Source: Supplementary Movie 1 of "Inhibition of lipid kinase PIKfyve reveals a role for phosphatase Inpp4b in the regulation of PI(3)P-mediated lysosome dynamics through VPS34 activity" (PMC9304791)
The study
The authors use immortalized mouse embryonic fibroblasts with or without the lipid phosphatase Inpp4b (Inpp4b+/+ and Inpp4b−/−), treat them with vehicle or with apilimod, a drug that inhibits the lipid kinase PIKfyve, and examine lysosome size, number, movement and function.

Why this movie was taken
It is the untreated reference of a set of four (two genotypes, vehicle or apilimod). The cells are Inpp4b+/+ and received vehicle only. They were pre-labeled with Lucifer Yellow (green), a membrane-impermeable fluorescent dye taken up by endocytosis and accumulated in lysosomes; only the dye is shown, with no marker for cell outlines or nuclei. Live spinning disc confocal imaging at 37 °C, a single z-plane every 20 s for about 15 min; single panel. The red clock (h:min:s) runs from 00:00:00 to 00:15:02. Scale bar 8 µm.

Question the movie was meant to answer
How do individual dye-labeled lysosomes behave over 15 min in these control cells, and how often, if at all, does one particle become two?

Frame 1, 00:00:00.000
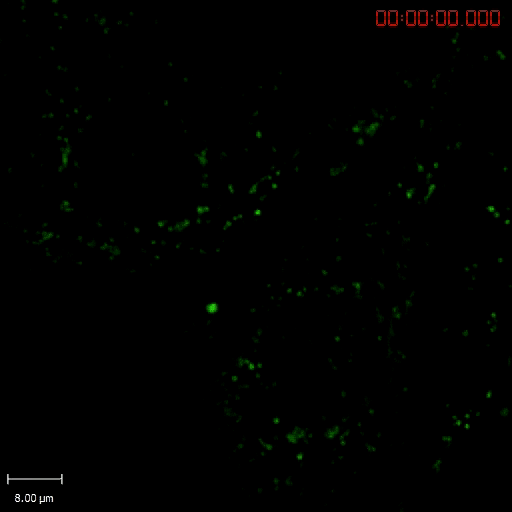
These fibroblasts keep their lysosomes in a steady state set by opposing processes. Lysosomes fuse with one another and with late endosomes, and they shed membrane and contents through fission and tubulation, while motors carry them along microtubules. From other work, PIKfyve supports the separating side by converting PI3P to PI(3,5)P2, and blocking it with apilimod makes lysosomes fewer and larger. Inpp4b removes a phosphate from PI(3,4)P2 to yield PI3P, PIKfyve's substrate, so its loss could plausibly shift this balance. Here both enzymes should be working, giving the baseline for fusion and fission.

Lucifer Yellow cannot cross membranes, so it reports the lumen of compartments reached by endocytosis. At the start the cells hold many separate lysosomes, mostly dots of about 1 µm or less, with some irregular patches that are probably clusters too close to resolve. None is a swollen vacuole, as expected with active PIKfyve. Many lie in arcs around dye-free areas; the one in the close-up, roughly 20 µm across, is probably a nucleus. One isolated, brighter body nearly 2 µm wide may be a dye-rich lysosome, or an aggregate or debris. Fission cannot be judged from one frame, and in a single plane a lysosome drifting into focus could mimic it.

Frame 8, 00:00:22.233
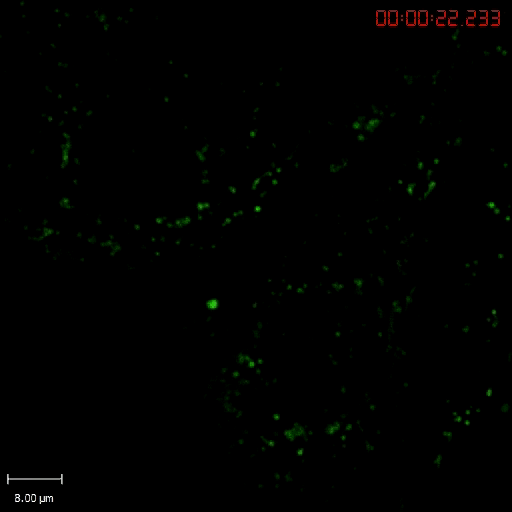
Most lysosomes are barely travelling over these 22 s. Nearly all the dye-filled bodies keep their neighbours and shift together by about 0.5 µm, which is stage or cell drift rather than transport. Lysosomes near the nucleus commonly spend long periods tethered or jiggling between short motor-driven runs. A few lysosomes do move on their own, about 1 µm relative to their neighbours, probably along microtubules, though 20 s sampling gives only net displacement.

Within several clusters the members rearrange. A curved row beside the central dye-free area now looks more continuous, either a short tubule or lysosomes lined up closely. Near the upper right edge, an elongated patch now resolves into two dots. The patch already had two brightness peaks about 0.7 µm apart at the start, and they are now about 1.1 µm apart, so two touching lysosomes moving apart is likelier than a new fission. No lysosome swells noticeably. The bright isolated body is unchanged in size and moves only with the drift, leaving its identity open.

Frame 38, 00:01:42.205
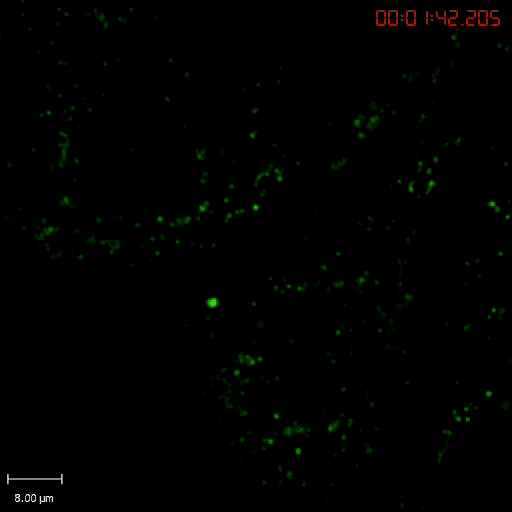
Lysosomes are now remodelling more than travelling, and one gives the best candidate fission so far. In the neighbouring cell, beside its nuclear area and above the bright isolated body, an elongated dye-filled body with a single brightness peak becomes two dimmer dots by 0:42. They are about 1.4 µm apart at first and just over 2 µm apart now. Together the two hold about as much dye as the parent did, which fits one lumen being shared between daughters, with motors probably pulling one away. Two abutting lysosomes parting would look similar, since no neck was caught. The cells also settle into sharper focus over this interval, with total dye signal up by about a quarter, so faint new dots elsewhere need not be new lysosomes.

Near the lower right, a compact lysosome gives way to a thin, faint process about 3 µm long, probably a tubule drawn out along a microtubule, whose far end has just come up to the next lysosome. The curved row persists, favouring a tubule or tethered chain over a chance alignment. Elsewhere neighbours touch without clear fusion, and none swells.

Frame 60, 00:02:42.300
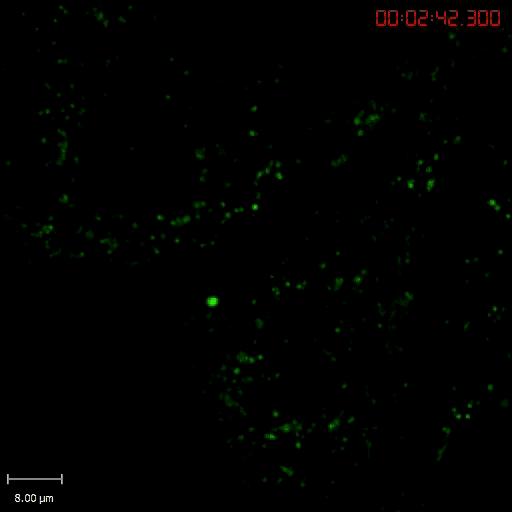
Lysosomes go on exchanging contacts and changing shape, now in both directions, while most hold station. Below the central dye-free area, two separate lysosomes become one elongated body in the last 20 s. This could be the start of fusion, but docking without lumen mixing would look the same at this resolution. Another close pair near that cell's upper border alternates between merged and separable, showing how easily brief contact mimics either event.

The curved row is now mostly separate dots, which weakens my tubule reading: it was probably a chain of adjoining lysosomes, although a tubule breaking up would look alike. At lower right, the thin process forms a faint bridge to the next lysosome at 2:02 and 2:22, then thins near that neighbour by 2:42. The bridge could be a tubule joining two lumens or one merely touching its neighbour. Below and to the right of the nucleus, a blurred lysosome stretches into a faint streak 2–3 µm long, probably another tubule pulled along a microtubule.

The dot that separated in the neighbouring cell has moved to nearly 3 µm from its sister, so that separation has lasted. No clear new fission occurs and no lysosome swells, consistent with balanced turnover.

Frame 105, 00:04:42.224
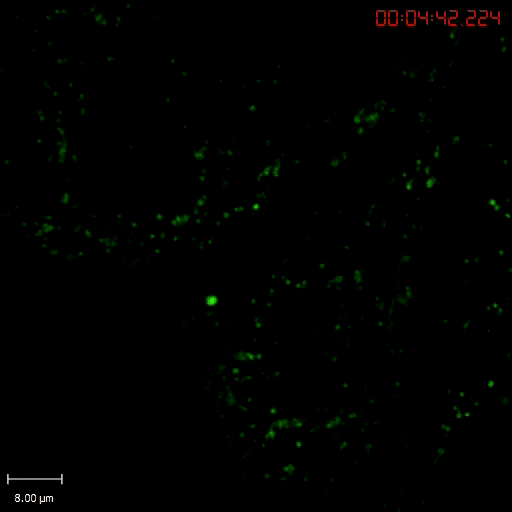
Joining now gives the clearer event, while separations continue beside it. Below the nucleus, the two lysosomes that met at 2:42 draw into one compact body by about 3:40 and remain single to the end of this interval, with no loss of dye. Two membranes that fuse round up this way, so this is probably a fusion, although tight docking is not excluded.

Beside the nuclear area, a dim lysosome carries a tail about 3 µm long for most of the interval; by the end a gap parts the body from the tail's tip. This fits a tubule pinching off, though part of the tail leaving the focal plane could look the same. Farther up, above that nuclear area, an elongated body also resolves into two dots nearly 2 µm apart. Two dots had come together there at about 2:40, so this may be a contact released rather than a fission.

Below the nucleus, a bright lysosome comes up against the end of a row and stays there for at least 40 s, through tethering or fusion. At lower right, the bridge between the process and its neighbour breaks by 3:22; both stubs draw back, and a tail now points the other way. Most other lysosomes hold station, and none swells.

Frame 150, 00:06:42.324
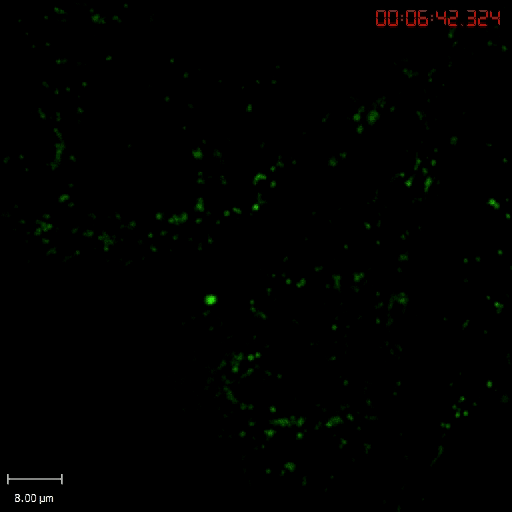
The lysosomes keep separating and joining, mostly through contacts that reverse. Above the bright isolated body, an elongated lysosome beside a curved one resolves into two dots at 5:02, which move from about 1.2 to over 2 µm apart and stay separate to the end. The same place held two separate dots at the start and again from 2:42 to 3:42, and they merged into one shape only at about 4:42. This is therefore probably two lysosomes that met and parted, perhaps with brief lumen contact, rather than one dividing. Conversely, two adjoining dots along the central cell's upper border become one elongated body for at least the last 40 s, through fusion or stable docking.

Two earlier readings weaken. The lysosome docked against the row below the nucleus has come away, favouring tethering over fusion. The dim lysosome's tail again seems to reach its body, so pinching off is less secure. The compact body formed by joining below the nucleus remains single, which strengthens that case for fusion. The lower-right process is a streak of about 3 µm again, probably re-extending or tilting back into focus. Near the upper right, an irregular cluster packs into an oval nearly 2 µm long, perhaps by coalescence, but no general swelling occurs.

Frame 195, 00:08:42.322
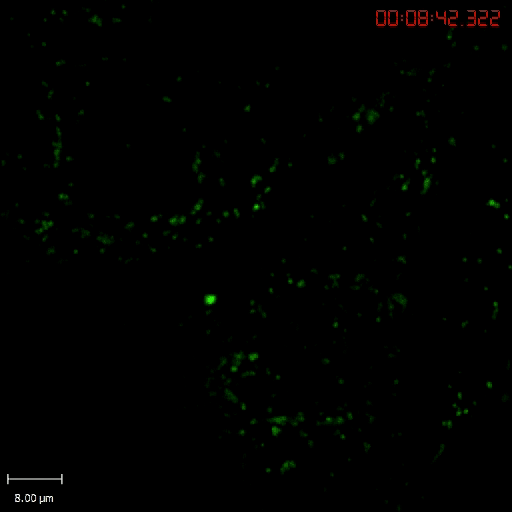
The lysosomes stay in turnover, and this interval strengthens one case of joining. The two dots that became one elongated body along the central cell's upper border remain a single body for two more minutes and shorten toward a compact shape. A fused membrane tends to round up this way, so fusion now looks likelier than docking, though rotation could look alike. Left of the nuclear area, another close pair appears as one body only by the end, too recently to distinguish fusion from contact.

The two lysosomes that parted above the bright isolated body stay separate, finishing about 3 µm apart, so their contact has been fully released. Below the nucleus, an oval body resolves into a row of dots, perhaps fission or a packed cluster loosening.

Shape also changes without division: the curved lysosome beside that pair shortens, while a compact one farther left stretches to 2–3 µm, probably pulled along a microtubule. Most others hold station, and none swells.

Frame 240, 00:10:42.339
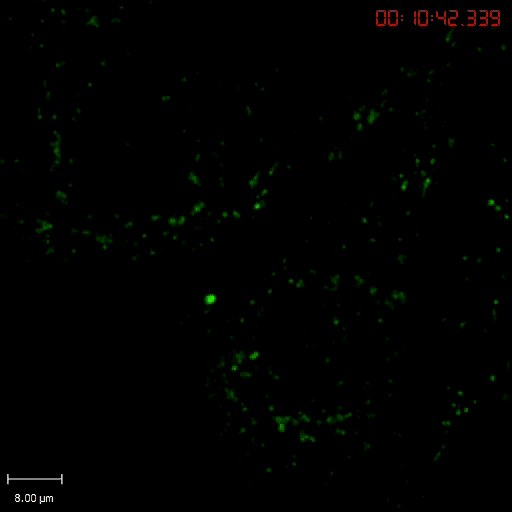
Directed transport now shows more clearly. Below the nucleus of the central cell, the compact body formed by the joining at 2:42, which had mostly stayed put, moves nearly 5 µm toward the perinuclear row, still as one body. It creeps and stretches at first, leaving a small neighbour behind, then covers about half the distance in the last 20 s. This fits dynein pulling it inward along a microtubule, though microtubule polarity is not visible. It ends against a smaller, stationary lysosome, giving one elongated shape that is too recent to separate contact from fusion.

The brighter lysosome that earlier left the row touches it again within 20 s and stays for the rest of the interval. Such repeated docking suggests reversible tethering, with fusion not excluded.

To the right of the nucleus, a faint process that had long trailed from a hook-shaped body draws in, leaving an open ring of dye. At the right edge, an elongated body resolves into dots, but separate dots stood there at the start, so this is probably contacts loosening. The pair above the bright isolated body remains distinct but draws back to about 2 µm. Most other lysosomes hold station, and none swells.

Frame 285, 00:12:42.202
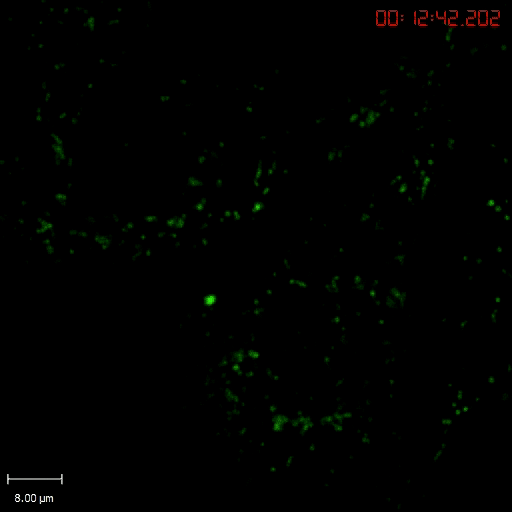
Lysosomes are still dividing, joining and moving inward at once. Left of the central nuclear area, an elongated body about 1.7 µm long becomes two small dots within a minute. They stay about 1.3–1.6 µm apart for the last minute, a reasonable candidate fission, though no neck was caught. Above the central cell, another lysosome thins into a streak nearly 4 µm long, probably a tubule; a late gap near its base could be scission or defocus.

The lysosome that had run inward did not stop at its neighbour: it closes the last 1–2 µm and packs into the perinuclear row. The brighter lysosome docked there remains in contact, and their T-shaped outline becomes more compact, which moves the reading toward fusion without excluding tight packing. Along the upper border, the joined body shows separate lobes again, which favours docking over fusion there, and by 12:42 a third lysosome has come up against it to form a short chain. Left of the nuclear area, a dot holds still for a minute, then apparently runs over 2 µm to a neighbour, fitting intermittent motor engagement. Most others hold station, and none swells into a vacuole.

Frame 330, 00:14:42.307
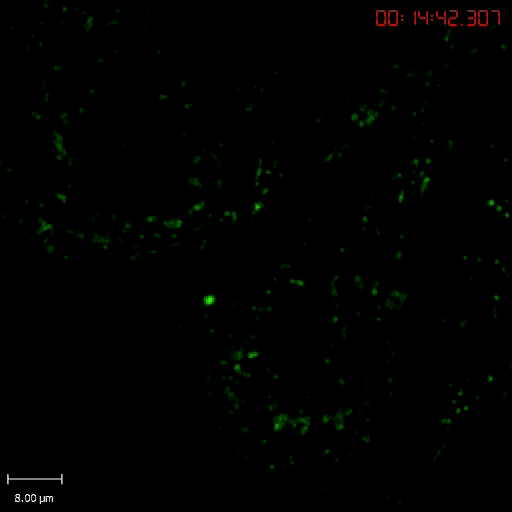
Lysosomes are still being remodelled more than relocated, and the candidate fission left of the central nuclear area becomes harder to read. One of its two dots comes to rest against a brighter lysosome by 13:22 and then shows only as a short tail on it. By 14:42 that tail reaches the other dot, so a faint curved process about 2 µm long links the bright lysosome to it. The separation was real for about two minutes, but renewed contact has followed it.

Along that cell's upper border, the chain of a neighbouring lysosome and the earlier joined body loosens by 14:02–14:22 and is touching again at 14:42. The two dots seen there now, about 1 µm apart, are these two partners, so this is docking and release rather than renewed fission. Nearby, an irregular cluster draws out within 20 s into a curved process 2–3 µm long that lasts to the end, either a tubule or a chain. The long streak above this cell also persists without dispersing fragments.

Right of the nucleus, the open ring closes around a dye-free centre about 1 µm wide, probably lysosomes around an unlabelled structure, since no dye-filled vacuole has formed. Such reversible contact and occasional separation, without net enlargement, fit balanced turnover.

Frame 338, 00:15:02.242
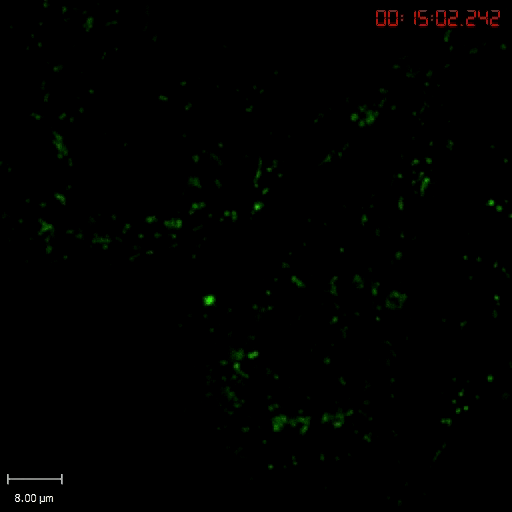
The lysosomes end the recording still reshaping locally, with no sign of net enlargement. Along the central cell's upper border, the joined body and the neighbour that has been touching and releasing it form one tilted shape about 2 µm long. So quick a reversal favours adjoining lysosomes swivelling against each other over completed fusion or fission. The streak above this cell now looks continuous to its lower end, which weakens my late-gap reading of scission. Nearby, a dim curved lysosome draws in to a compact shape, while the faint process left of the nuclear area still links the bright lysosome to the candidate daughter. The dim ring also persists, though what it surrounds is unknown.

Over 15 min, these control cells show one or two convincing separations among more than a hundred dye-filled bodies, none proven without a membrane marker. Reversible contacts are commoner. Active PIKfyve probably helps sustain this balance, but only the apilimod movies can test that.

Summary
Fibroblast lysosomes hold their number and size by balancing fusion against fission and tubulation, while motors and tethers set their position. From other work, PIKfyve supports the separating side by making PI(3,5)P2, and its inhibition leaves fewer, larger lysosomes [PMC8610251]; Inpp4b supplies PI3P for it on late endosomes [PMC9531306]. In these untreated cells, Lucifer Yellow fills many small lysosomes from 0:00, often in arcs around probable nuclei, and most barely travel: relative to their neighbours they typically shift only 0.1–0.2 µm between images. The best separation came at 0:42, when one body in the neighbouring cell became two that together held about the same dye and moved over 3 µm apart by 4:02. A second came between 10:42 and 12:42 left of the central nucleus, but its dots later touched neighbours again. The best joining came at 2:42 below that nucleus: two lysosomes rounded into one body, which then ran nearly 5 µm toward the perinuclear row by 10:42, fitting dynein transport, and packed into it. Contacts were commoner and often reversed. Some lysosomes formed streaks of 2–4 µm, probably tubules, without proven scission. No lysosome swelled into a vacuole by 15:02, which suggests that joining and separating stayed roughly balanced.

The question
The movie answers this partly. Most lysosomes jiggle, touch neighbours and change shape in place; only about 1 in 100 image-to-image steps exceeds 1 µm. One becoming two is uncommon: among more than a hundred dye-filled bodies, I found two candidates in 15 min (at 0:42, and by 12:42) in which one body divided without two separate dots having just met there. Other apparent divisions, including pairs that parted at 4:42 and 5:02, were dots that had been separate earlier and then met, and a pair near the upper right edge already had two peaks at 0:00. None is proven: 20 s sampling, one plane and no membrane marker cannot exclude abutting lysosomes parting, fast fissions could be missed, and focus was still settling in the first two minutes. In the companion movies, dye-filled bodies are typically wider after apilimod (about 1.2 µm with Inpp4b and 1.6 µm without) than in vehicle (about 0.8 and 0.9 µm), which fits a loss of the separating side. That compares one field per condition, so it cannot establish an Inpp4b effect.

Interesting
Lysosomes below the central nucleus become somewhat more tightly packed, late and in a step: the share of local dye lying close to the nucleus is 70–80% until about 10:00 and near 90% from 11:00. A few arrivals, including the inward runner, account for much of it, so this need not be a general gathering. Imaging stress could contribute, since photodamage is known to disturb lysosome fusion and fission dynamics [PMC8610251]. I am moderately sure of the packing, less of its cause. Z-stacks, a microtubule marker, dynein inhibition and lower light exposure would test it.

A dim ring of dye to the right of the central nucleus grows out of a hook-shaped body with a long faint process: the process draws in between 8:42 and 10:42, and the open ring closes around a centre about 1 µm wide by 14:42. It could be a tubule and lysosomes wrapping an autophagosome, lipid droplet or unlabelled vacuole, or a chance arrangement. My confidence is low; LC3, lipid and LAMP1 markers would separate these.

The thin process near the lower right bridges to a neighbouring lysosome at 2:02–2:22, breaks from it by 3:22 and then points the other way for most of the movie. It could be a long-lived tubule held along a microtubule, or a row of small lysosomes. My confidence is moderate to low; LAMP1 with tubulin imaging, faster volumes and local photobleaching would test whether the bridge joins the two lumens.

